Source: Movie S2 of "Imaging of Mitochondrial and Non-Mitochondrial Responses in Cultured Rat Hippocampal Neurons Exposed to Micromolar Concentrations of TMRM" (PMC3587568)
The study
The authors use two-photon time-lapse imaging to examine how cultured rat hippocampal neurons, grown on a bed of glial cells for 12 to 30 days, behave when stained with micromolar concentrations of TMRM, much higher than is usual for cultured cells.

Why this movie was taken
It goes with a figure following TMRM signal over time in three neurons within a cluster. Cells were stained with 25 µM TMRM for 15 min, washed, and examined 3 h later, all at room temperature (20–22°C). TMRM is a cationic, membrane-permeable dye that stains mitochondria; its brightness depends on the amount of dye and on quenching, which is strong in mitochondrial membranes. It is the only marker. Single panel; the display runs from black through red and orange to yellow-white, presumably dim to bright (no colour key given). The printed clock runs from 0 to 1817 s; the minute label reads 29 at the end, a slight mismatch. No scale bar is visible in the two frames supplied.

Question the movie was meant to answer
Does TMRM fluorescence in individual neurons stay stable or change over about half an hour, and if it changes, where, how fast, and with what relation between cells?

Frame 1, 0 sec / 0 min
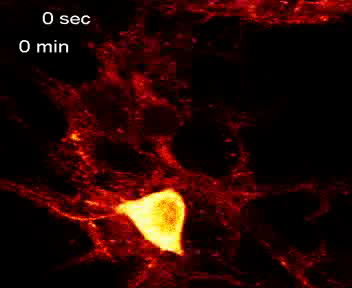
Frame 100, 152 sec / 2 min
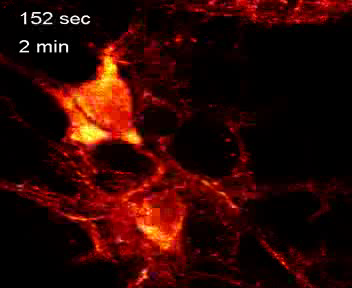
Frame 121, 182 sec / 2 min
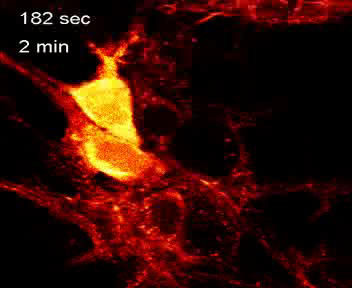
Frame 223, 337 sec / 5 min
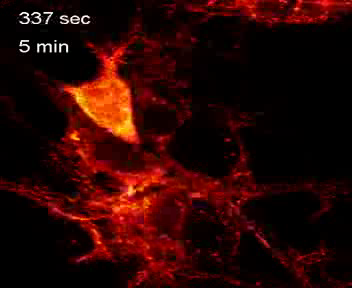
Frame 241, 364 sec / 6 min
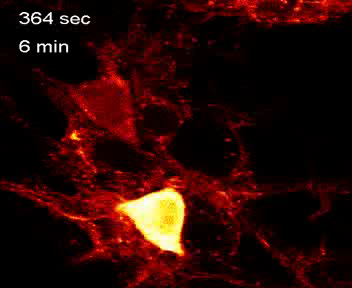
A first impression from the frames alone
TMRM switches repeatedly and reversibly between a dim granular state and a bright diffuse state in three neurons, without loss of peak brightness. Frames: the first neuron is near maximal at 0, 364, 778, 1143 and 1532 s, with a granular cytoplasm around a dark nucleus in between. The second and third neurons do the same on their own schedules. Established: crowded TMRM in polarized mitochondria is quenched and fluoresces more when released. Inference: each flare is a near-cell-wide mitochondrial depolarization, followed by repolarization and recapture of the same dye. Repeated recovery from such large depolarizations is unusual if they reflect damage, and it could be a relaxation-type oscillation, possibly promoted by the dye load and light. A rhythm in plasma-membrane voltage could also move dye and is not excluded.

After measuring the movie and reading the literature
Dye-loaded neurons flash repeatedly and recover
Three neighbouring neurons overloaded with a mitochondrial dye light up across the cell body and go dim again several times in half an hour at nearly the same peak brightness, as the source paper already plots, and the cause was not measured in these cells.

Nothing in this movie tests the cause: only TMRM was recorded. The observation itself holds. In 3 of 3 neurons and 14 flares, the cell body passes from dim and granular to bright and diffuse and back. The neurons keep different schedules. The change is 5- to 10-fold on the display scale and includes the nucleus in both cells where it was measured. The last peak is 0.97 to 1.00 of the first, and clipping does not explain this because the second neuron has no near-white pixels. Glia, background and one neighbouring soma do not flare.

Two added measurements qualify it. The dim granule pattern is about as similar across a flare as within an undisturbed dim period in N1 and N2, and slightly less in N3. So cells return to much the same state. However, flare area falls from first to last complete flare in 3 of 3 neurons. Peak height is kept; the total signal per flare is not.

The interpretation is only partly supported. Release and recapture of a quenched pool fits, but calling each flare a near-cell-wide mitochondrial depolarization goes further than the data. In the source paper, cells in 100 µM FCCP, whose mitochondria did not label, still brightened and some oscillated. That speaks against polarized mitochondria being required. It is not decisive: Fig 7a plots two such neurons with one dim interval each, in other cells at a lower dye dose, and the ratio change in Fig 7b is small. Lifetime differs between bright and dim cells. Calcium spikes did not follow TMRM. My own regression on granules gave opposite answers in two neurons, and only 4 of 13 flares crossed the soma slowly enough to argue much about voltage.

Other movies give limited support. In S3, one of ten bright or switching somata makes a dim-bright-dim cycle, across a cut at 7.0 min, and three of three dim somata stay flat. S1 shows sudden brightening without full recovery. Neither shows repeated full cycles.

This is already in print. Fig 6 plots these same neurons, and the text describes the oscillations, waves, nuclear entry and a proposed exchange between quenched and unquenched compartments. Similar cell-wide oscillations, read as true potential changes, are known in heart cells. What remains new is a minor quantification for three cells in one movie.

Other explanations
1. Near-cell-wide mitochondrial depolarization and repolarization as the whole cause (first reader): about 22%. For: FCCP at low dye moves dye from mitochondria to cytosol (Fig 1). Against: FCCP-treated cells still brighten (2 of 2 plotted); FCCP release raises whole-cell signal only about 1.5-fold in Fig 1b versus 5- to 10-fold here, though dye load and display differ; mitochondrion and cytosol rise together in Fig 2b and 3a, possibly overlap of bright cytosol. Deciding test, not runnable here: a non-TMRM sensor.

2. Plasma-membrane voltage rhythm: about 8%. For: patching stopped the oscillations. Against: Fig 8 shows calcium spikes unrelated to TMRM in 2 plotted neurons, 8 stated; lifetime shift. My front timing is weak evidence: the 10-90% onset spread is 27 s or more in only 4 of 13 flares and 3-18 s in the other 9, at 3 s sampling. No voltage reporter.

3. Focus, drift, display or clipping: about 2%. Against: separate flares in the same frame, steady glia and background.

4. Light as trigger: about 3%. Paper: oscillations present at once in cells kept dark in dye. No unilluminated control in the movie.

5. Calcium as driver: against, Fig 8. For a permissive role: low external calcium and intracellular EGTA stopped oscillations. The initial calcium rise precedes the initial TMRM jump by about 15 min in 8 of 8 cells (Fig 5).

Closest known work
Nearest: PMC3587568, the source (opened): same cells, same finding, same compartments proposed. What is left as new is only the measurements of flare area and granule-map recovery.
PMC7077512 (opened at passages): heart cells with 100 nM TMRM, propagated depolarization then cell-wide oscillations after a laser flash. Same: repeated cell-wide cycles. Different: cell type, dose, trigger, reading as mitochondrial potential.
PMC9852550 (opened at passages): post-ischaemic potential oscillations in neonatal heart cells, tied to matrix redox. Same: repeated recovery. Different: trigger, independent redox sensor.
PMC4244163 (not opened; opening seen): photo-induced reversible flickering in myotubes, a lead only.

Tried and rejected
Clipping as the cause of equal peaks: N2 has no near-white pixels yet keeps its peak. Drift or bleaching: glia fall only about 13%. Granule-emptying regression: N1 and N3 disagree, undecided. Fixed pacemaker site: onset directions vary in N1 and N2; N3 starts upper left in 3 of 4 events, too few. Slow fronts as proof against voltage: only 4 of 13 flares spread over 27 s or more, so dropped as strong evidence. Steady shortening of all flares: N1 only, though area falls first to last in 3 of 3. My earlier dim-to-dim range for adjacent periods was imprecise; it is 0.82-0.90, and the fairer test is a check. S3 as clean replication: weakened by the cut at 7.0 min. Searches for a later report in neurons returned only the source, limited to open titles and abstracts.

